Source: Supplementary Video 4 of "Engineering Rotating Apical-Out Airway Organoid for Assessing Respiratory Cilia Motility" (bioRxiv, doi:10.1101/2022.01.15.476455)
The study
The authors grow organoids from human bronchial (airway) basal stem cells in suspension without matrix, so that the apical, ciliated surface faces outward. They embed mature organoids (day 21 to 28) in 40% Matrigel, film them, and use computer-vision tracking to measure angular velocity as a possible readout of cilia motility.

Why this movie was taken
It is part of a test with EHNA, a known inhibitor of dynein, the motor that powers cilia beating. Left block: 0 mM EHNA (control); right block: 1 mM EHNA. Top row: before treatment; bottom row: the same organoid after 2 hours. Each set shows, left to right, the transmitted-light organoid cropped to a round region, the same view with tracking overlay, and a time-synchronised plot of angular velocity (rad/s). Green traces are software-drawn paths of tracked points, not fluorescence; in this pipeline points are recomputed, and traces reset, every 1 s (25 frames). The plots run 0 to 5 s over 125 frames. No scale bar is shown.

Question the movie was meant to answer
Does the organoids' rotational motion differ before and after treatment, with and without EHNA?

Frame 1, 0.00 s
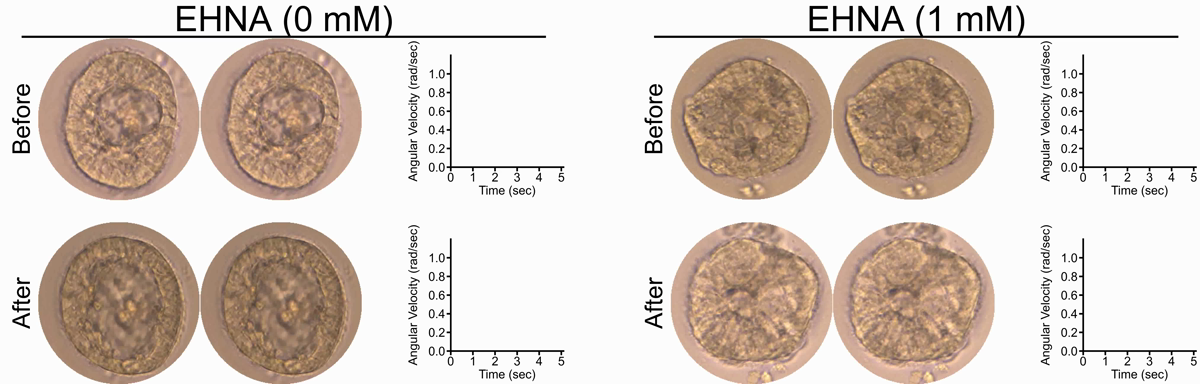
Each organoid is a ball of human airway epithelium turned inside out, so its multiciliated cells face the surrounding gel rather than an enclosed lumen. In motile cilia generally, axonemal dyneins use ATP to slide neighbouring microtubule doublets, and the axoneme converts that sliding into bending, typically at several beats per second. Cilia pushing on fluid at the surface feel an equal and opposite force; if their strokes share a net direction around the ball, the reaction torque spins the whole tissue. Angular velocity is therefore a collective readout that depends on beating, but also on ciliated-cell number, alignment of strokes and drag from the Matrigel. EHNA should remove the motor step, although it also inhibits adenosine deaminase and PDE2.

The epithelia look intact at the start. The control organoid has a thick wall of radially elongated cells around a central cavity containing debris, and this cavity looks wider at 2 hours, perhaps because the organoid has turned or the focal plane differs. The EHNA-group organoid is more compact, with no clear cavity; after treatment its cells still form a coherent, radially arranged mass, with no obvious disintegration. Individual cilia are not resolved, and the plots are empty, so neither beating nor rotation can be judged yet.

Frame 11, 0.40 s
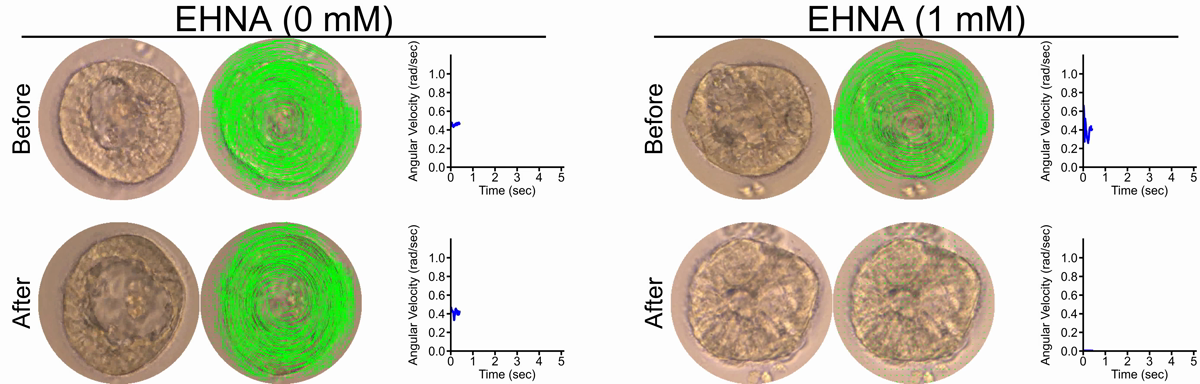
Three of the four organoids are now spinning, while the EHNA-treated one stands almost still. On the plots both control recordings run at about 0.4 to 0.5 rad/s, and the pre-drug EHNA-group organoid falls from an early peak near 0.65 to between 0.3 and 0.45. Tissue landmarks have gone much further than that: about 95° in the first control, 60° in the 2-hour control and 45° in the pre-drug organoid, where the plots predict only 8 to 11°. Tracked points sweep concentric arcs, so cells and cavity turn together. Spheroids rotated by crawling cells in other systems typically need tens of minutes to hours per turn, so net torque from surface cilia is the likely drive at either rate, although beating itself is not resolved.

Debris beside the pre-drug organoid stays put, which argues against stage motion. A particle beside the first control instead drifts counterclockwise, the way that tissue spins, so fluid or mucus near its surface is probably carried along.

After 2 hours in EHNA the cells barely shift. Probably dynein can no longer power the strokes. The control's persistent spin argues against time in gel alone, but lost coordination or broader toxicity remains possible.

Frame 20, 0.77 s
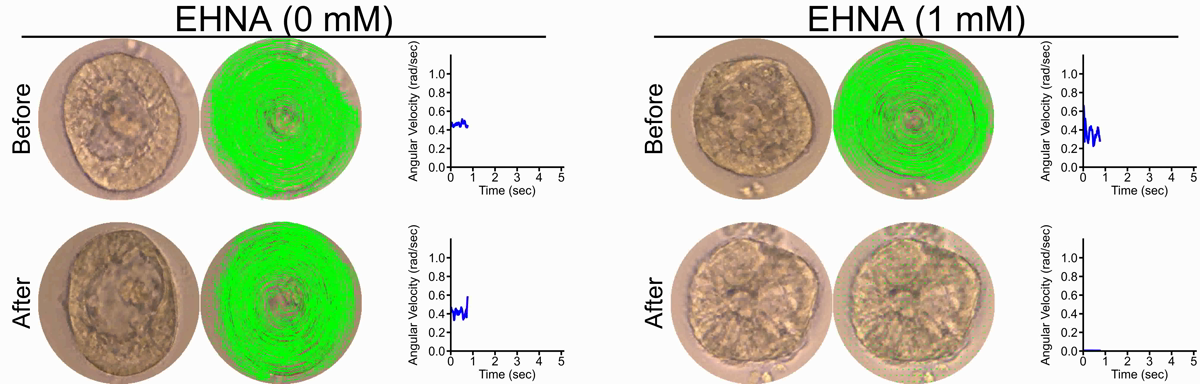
The cilia of the three untreated organoids appear to be driving their tissue continuously. At this scale viscous drag stops motion almost at once, so sustained spin needs torque at every moment, probably the averaged output of many cilia beating out of step. In this interval the first control turns about 105° and the other two nearly 60°, where the plots predict about 10° or less. The first control's outline does not simply swing round: it goes from nearly round to a clearly upright oval. A rigid tissue turning about an axis tilted to the line of sight would do this, although squeezing by an oval gel pocket is possible. Because the bodies are not round, and the particle beside the first control keeps drifting with the spin, the tissue probably turns in fluid or yielding gel; firmly gripping Matrigel would block it.

The controls stay mostly near 0.4 to 0.5 rad/s on the plots. A last-moment jump to about 0.6 in the 2-hour control is too brief to call a change in ciliary drive. The pre-drug EHNA-group organoid fluctuates around 0.25 to 0.4.

After EHNA, velocity reads near zero, but the cells have slipped counterclockwise by just under 1° since the start.

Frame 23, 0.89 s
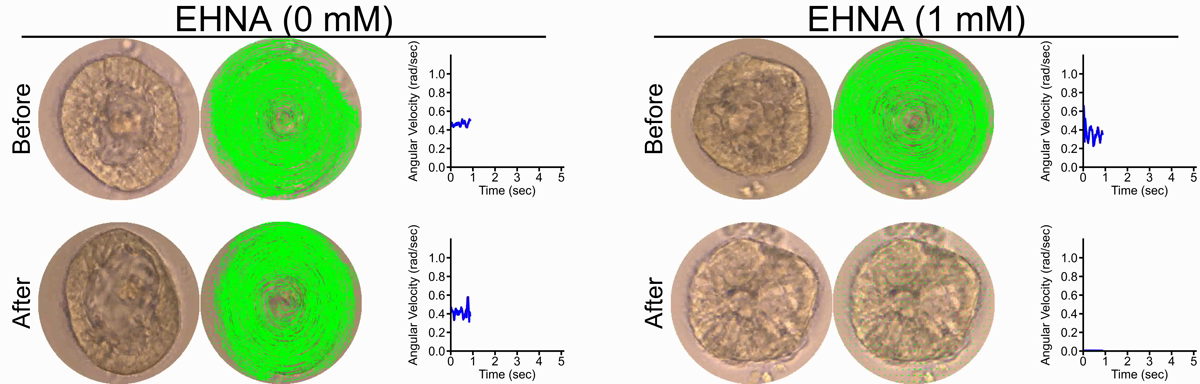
The cilia of the untreated organoids are probably still delivering a nearly steady torque, and this interval shows how little the short velocity swings mean. The 2-hour control's plot falls from its peak near 0.6 rad/s to about 0.3 to 0.4 within two frames, while its tissue keeps turning at its usual pace. At this scale viscous drag would let rotation follow a real change in torque, so the jump more likely reflects tracking error than all the cilia surging and slackening together. The pre-drug EHNA-group organoid stays near 0.35, and the first control near 0.5.

The tissues again outrun their plots, turning about 28°, 16° and 20° in the first control, 2-hour control and pre-drug organoid where only 2 to 3° is predicted. A turn at the plotted rates would take about 15 s, far longer than the images imply. The plots are therefore not absolute rates, unless playback is faster than real time, and faster turning would favour ciliary drive even more.

The EHNA-treated epithelium hardly moves over these frames, so the treated-untreated contrast does not depend on that calibration.

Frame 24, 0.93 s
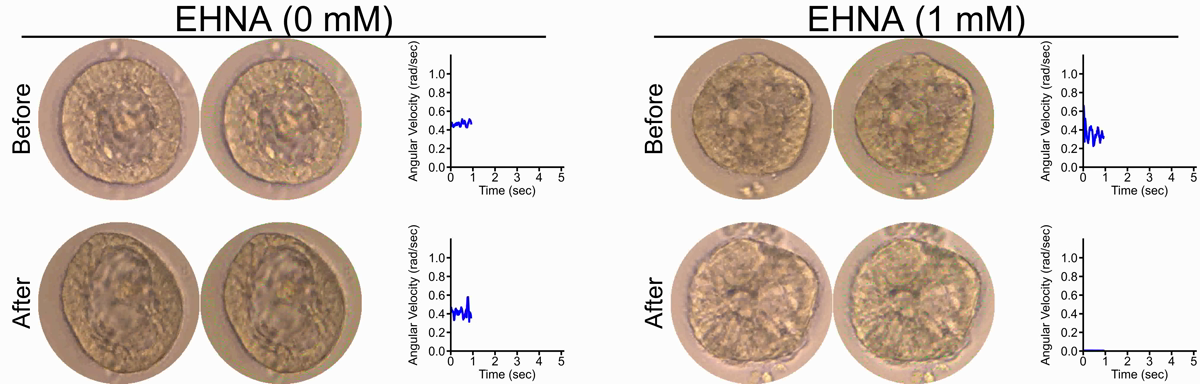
The three untreated organoids are probably still spinning under steady ciliary torque. Their arcs vanish because the software has re-seeded its points, not because the cilia stopped, and the plots carry on near 0.5 and 0.3 to 0.4 rad/s in the controls and about 0.3 in the pre-drug EHNA-group organoid.

These three tissues also jump in orientation, by about 34°, 21° and 16°, roughly four to five of their smallest frame-to-frame steps, and the first control's outline becomes nearly round. With no velocity spike, images skipped at the reset are more likely than a ciliary surge. The skip accounts only for this jump: between resets the tissues also turn several times faster than plotted, so reorientation there is real motion.

With the overlay clear, both control epithelia show continuous walls and smooth outlines. The EHNA-treated organoid keeps the same cell pattern across the break, though it has crept round by about 1° since the start.

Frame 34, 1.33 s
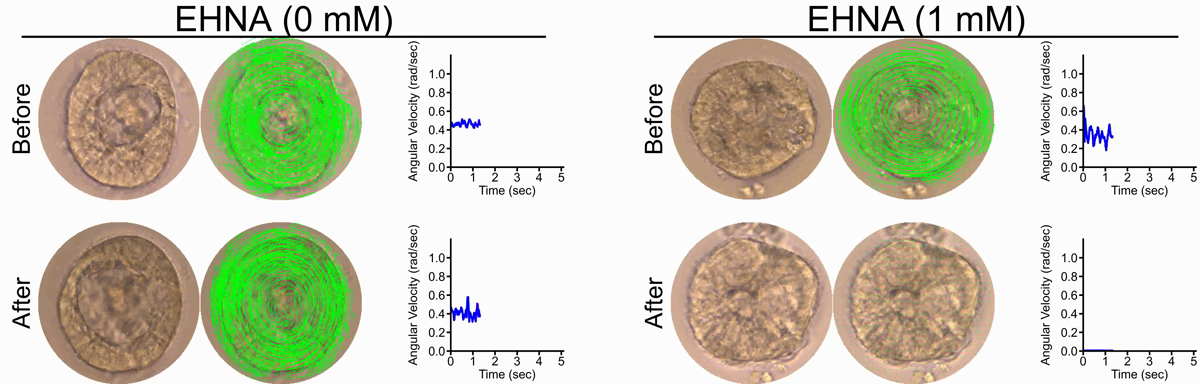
The cilia of the three untreated organoids are probably still supplying net torque, and the first control has come almost full circle. Its upright oval and compact, well-defined cavity ring match the opening view after about 350° of counterclockwise turning, or nearly 5 rad/s, about ten times its plot. On the way it looked nearly round with a less distinct cavity, so different sections of the tissue came into focus. Rigid tissue turning about a tilted axis would do this, as uneven ciliation or stroke alignment could produce. A return to the starting view makes contraction unlikely, though squeezing by an oval gel pocket could contribute. The 2-hour control becomes rounder, with a thicker-looking wall, and has passed half a turn.

The skipped images at the reset cannot explain this: within this interval the pre-drug EHNA-group organoid's corner swings clockwise by about 45°, against roughly 8° predicted. Its dip to about 0.2 rad/s and rebound above 0.4 stay within its earlier noise.

The EHNA-treated cells keep their arrangement and have turned only about 1.5° since the start.

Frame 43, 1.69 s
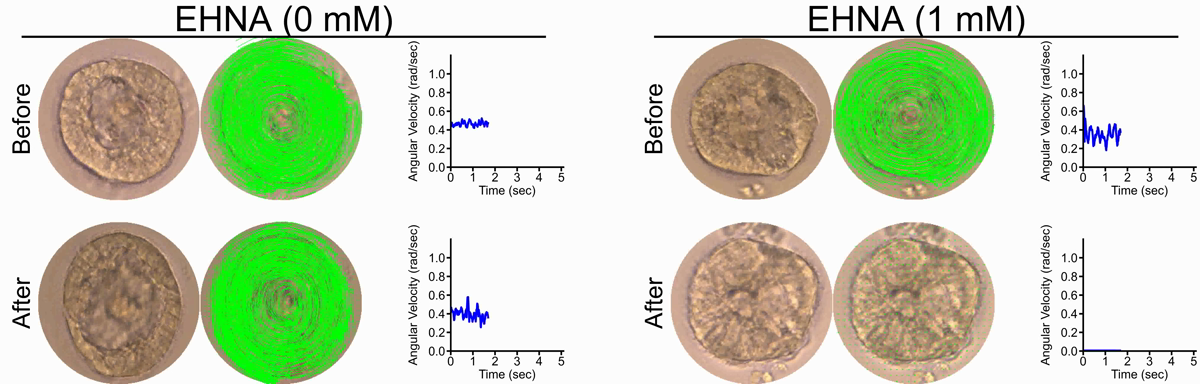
The cilia of the three untreated organoids are probably still delivering a nearly constant net torque, because each tissue keeps turning while its plotted speed only fluctuates. The first control holds near 0.45 to 0.5 rad/s. The 2-hour control dips to about 0.25 and recovers toward 0.4, and the pre-drug EHNA-group organoid varies between roughly 0.25 and 0.45. Neither looks like a lasting change in ciliary drive.

The first control turns by nearly 90°, its cavity swinging round with the wall, but its outline loses almost all its elongation instead of becoming a diagonal oval. Flat rotation would preserve that elongation, so the tilted axis gains support. The view also closely matches the one at 0.40 s, one turn earlier. The 2-hour control returns to an upright oval, which argues against contraction. The first control's turn far exceeds the roughly 10° its plot predicts, so absolute rates stay unresolved.

The EHNA-treated cells read near-zero velocity and have crept only about 2° counterclockwise in all, consistent with lost ciliary propulsion.

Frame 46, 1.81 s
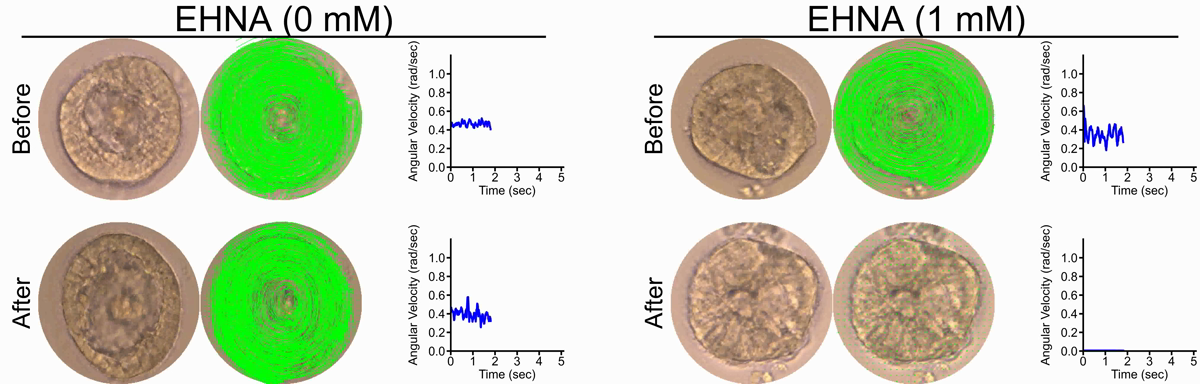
The cilia of the three untreated organoids are probably still pushing with a consistent directional bias, because the best-marked tissue turns one way in successive steps. The protruding corner of the pre-drug EHNA-group organoid moves progressively clockwise, by about 15°, without reversal. Uncoordinated strokes would largely cancel or make the ball jitter, so some shared stroke direction is likely. Debris just outside it barely moves as the tissue turns past, so it is probably held in gel beyond the reach of strong ciliary flow.

The first control turns about 29° counterclockwise, its cavity moving with the wall, and the 2-hour control about 16° in the same sense. Final plotted dips, to about 0.4, 0.33 and 0.27 rad/s in the first control, 2-hour control and pre-drug EHNA-group organoid, are too brief to show weakening cilia. All three turns outrun the 2 to 3° their plots predict.

The EHNA-treated cells look fixed over these few frames, but since the start they have drifted about 2° counterclockwise, so weak residual torque cannot be ruled out.

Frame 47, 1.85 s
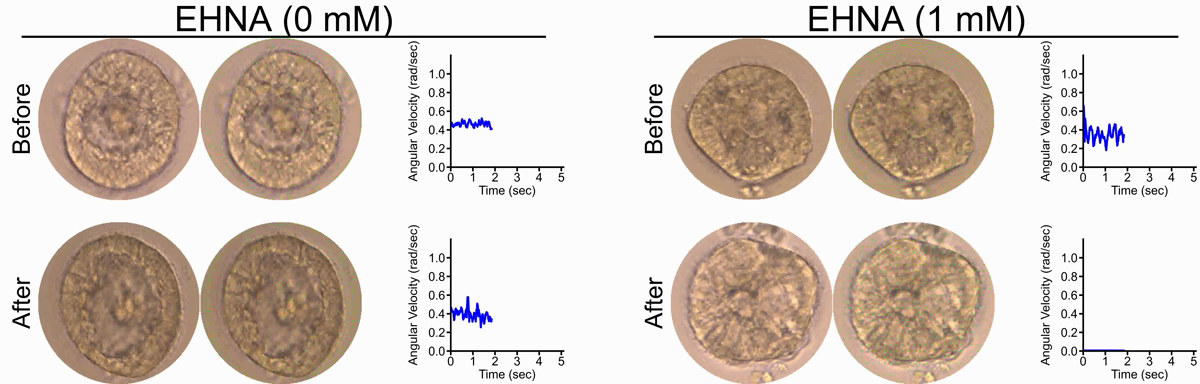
The cilia of the three untreated organoids probably keep supplying torque, since their plotted speeds pass through this second software reset without a spike: about 0.4 rad/s in the first control and roughly 0.35 in the other two.

Yet the first control switches from nearly round to upright oval in one frame, and the pre-drug EHNA-group organoid's outline also changes abruptly. Viscous tissue could not reshape and turn this much in 0.04 s. Because a similar jump came with the first reset, a gap in the displayed images is now the better explanation, although plotted time runs on smoothly. Shape changes spanning a reset therefore should not count as tumbling.

With the traces cleared, both control walls look continuous around their cavities, so the rotating epithelia show no obvious damage. The EHNA-treated cells keep the same pattern. If time was skipped, that organoid also stayed still through the gap, strengthening the case for lost propulsion.

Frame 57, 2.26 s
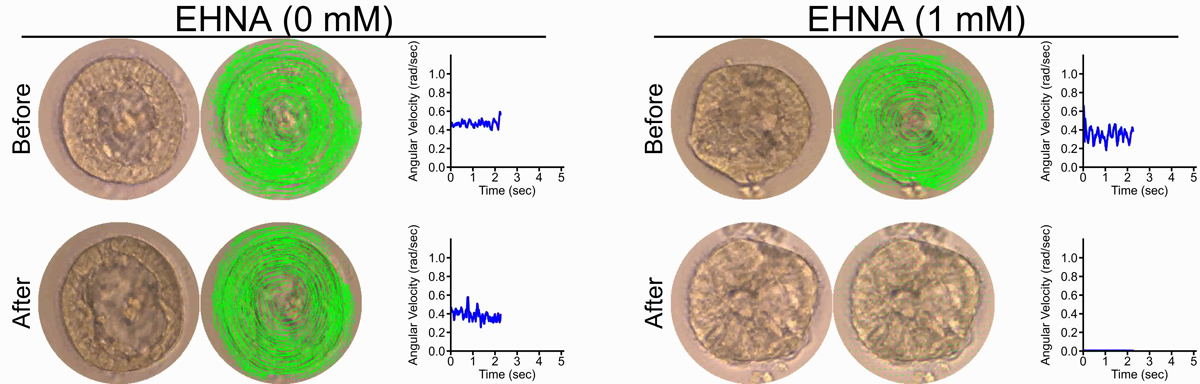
The cilia of the three untreated organoids are probably still delivering steady net torque, and rotation resumes smoothly after the reset. The first control turns about 95° counterclockwise, carrying its cavity with it, while its outline shortens from upright oval to nearly round. This sequence has no reset inside it, and flat rotation would have preserved the elongation, so a tilted spin axis fits better. The 2-hour control, also counterclockwise, has come back to an early view of itself after about 2 s, so one turn now takes it clearly longer than the roughly 1.3 s it needed before the wait.

The corners of the pre-drug EHNA-group organoid keep advancing clockwise. Spin direction therefore differs between organoids, perhaps because each organoid's ciliary alignment arises independently or because they are viewed from opposite ends.

The first control's plotted rise to about 0.6 rad/s is too brief to show stronger beating. The 2-hour control holds near 0.35 and the pre-drug EHNA-group organoid at roughly 0.3 to 0.45. The EHNA-treated cells have drifted only about 3° in all, consistent with dynein block but not proof of it.

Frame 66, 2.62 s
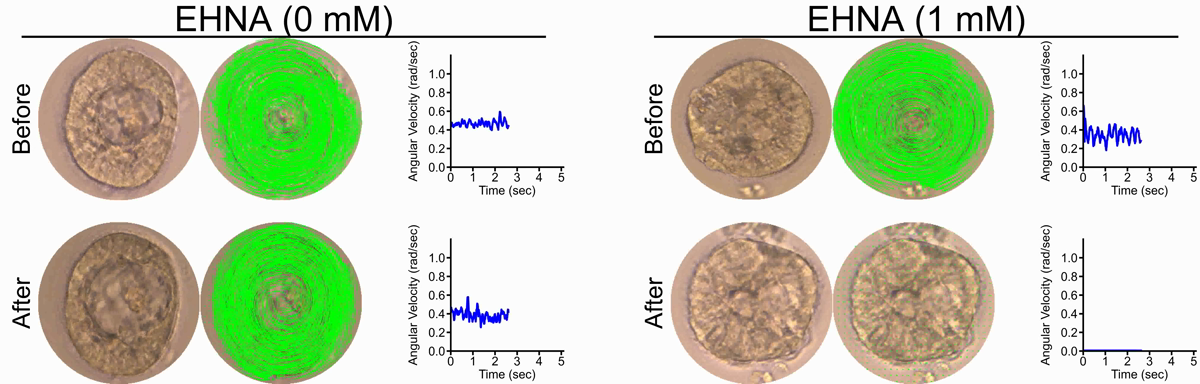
The cilia of the three untreated organoids are probably still turning their tissues without a pause. The first control passes through its rounder view and stands upright again, with the compact cavity ring of 1.33 s, one turn later. The 2-hour control leans and also comes back upright. Elongation is lost and regained with each half-turn, which fits rotation about a tilted axis and rules out lasting contraction.

The first control has turned about 170° counterclockwise since its last upright view at 1.85 s, near 4 rad/s, where its plot predicts only about 20°. Recurrence of the same view once per turn excludes rocking. Plot scale or playback is therefore off, and even relative plotted speeds need care.

The pre-drug EHNA-group organoid completes about one clockwise turn, its corner back where it began. Its outline and internal marks turn together without changing much, so its axis lies closer to the line of sight. Plotted speeds stay near 0.5, 0.4 and 0.25 to 0.45 rad/s, so the first control's brief 0.6 was not a change in ciliary drive. The EHNA-treated cells have turned only about 3.5° since the start.

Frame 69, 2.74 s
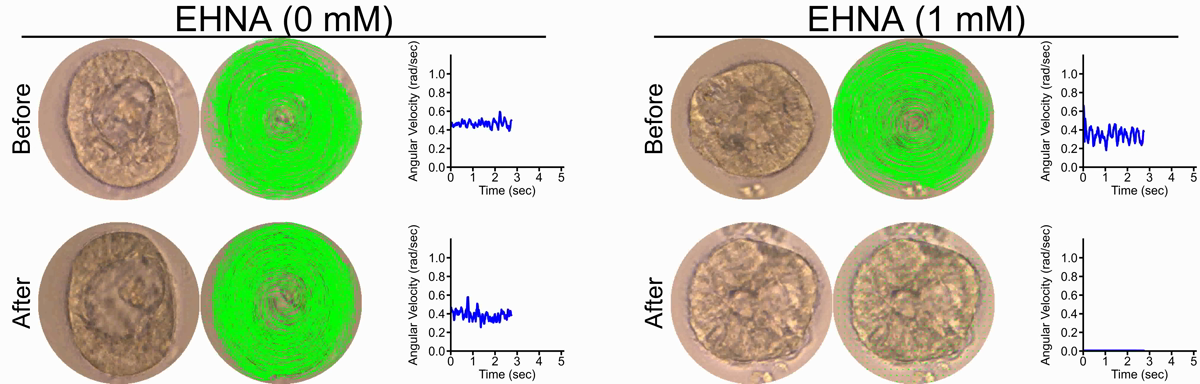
The cilia of the three untreated organoids are probably still turning their tissues without interruption. The first control's upright oval begins to lean again, its top tipping counterclockwise by about 35°, which continues its earlier direction. Its cavity changes shape more than the wall does, as expected if a tilted spin axis brings another section into focus. The 2-hour control turns about 23° in the same sense.

In the pre-drug EHNA-group organoid, a dark internal patch and the outer corners move clockwise together by about 14°, so deep cells travel with the surface as one body. Its plotted speed drops to about 0.25 and rebounds near 0.4 rad/s, another of its repeated swings. I called these noise, but they may partly reflect varying drag as its corners turn. They need not mean that cilia beat in unison.

The controls stay near 0.4 to 0.5 and 0.35 to 0.4 rad/s on the plots, while the EHNA-treated cells, drifting by about 4° in all, show no comparable motion.

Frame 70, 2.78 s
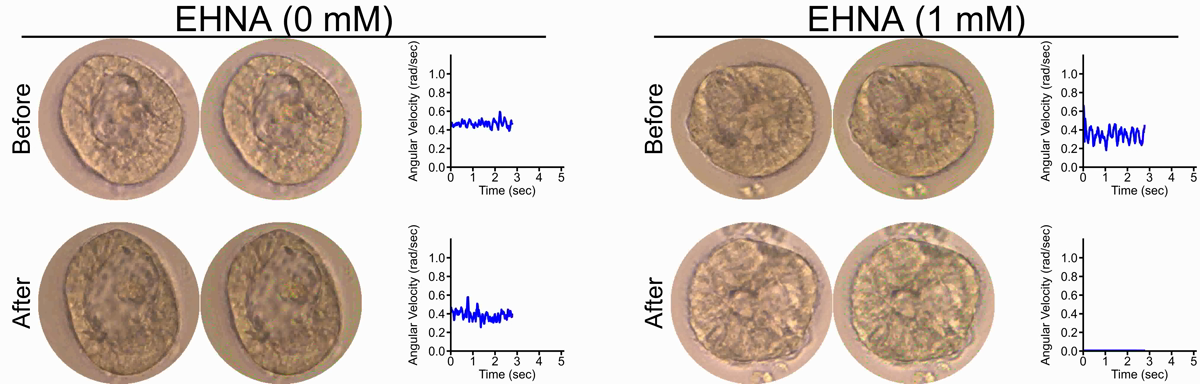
The cilia of the three untreated organoids probably keep supplying steady torque, since plotted speeds cross this third software reset without a spike, at about 0.5 rad/s in the first control, just under 0.4 in the 2-hour control and roughly 0.4 in the pre-drug EHNA-group organoid.

All three tissues nevertheless change orientation or outline in a single frame, as at both earlier resets. A repeat this regular strengthens the case for images being skipped there, because neither cilia nor viscous tissue would follow the software's timing. The new views therefore cannot be read as tumbling or deformation.

With its traces cleared, the 2-hour control shows radially elongated cells still forming a continuous wall around a cavity with clumped debris, so its lasting spin goes with an epithelium that looks intact. The EHNA-treated cells keep the same arrangement across a third break, with velocity still near zero, as expected if ciliary propulsion is lost.

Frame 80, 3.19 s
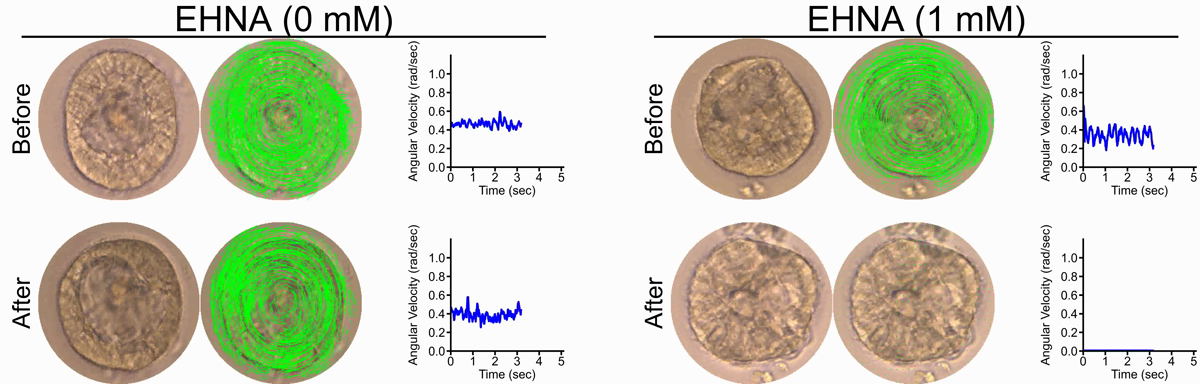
The cilia of the three untreated organoids are probably still driving rotation, and the controls again show motion out of the viewing plane. The first control turns about 105° counterclockwise as its outline goes from an oblique oval through a rounder view to an upright oval. This upright view is not the ring view of 1.33 and 2.62 s: it lies about half a turn from the latter, shows a lobed, less sharply bounded cavity, and repeats the view seen near 0.7 s, two turns earlier. The two faces differ, and each comes back, so a tilted spin axis, perhaps from uneven ciliation, fits better than contraction. The 2-hour control becomes rounder, as it did around 1.3 s.

The pre-drug EHNA-group organoid's corner moves clockwise by about 50°, far beyond the roughly 8° its plot predicts. Its dip to about 0.2 rad/s and the 2-hour control's short peak near 0.5 look like earlier fluctuations, while the first control stays near 0.45. The EHNA-treated cells have crept only about 4.5° counterclockwise since the start, as expected if little or no ciliary torque remains.

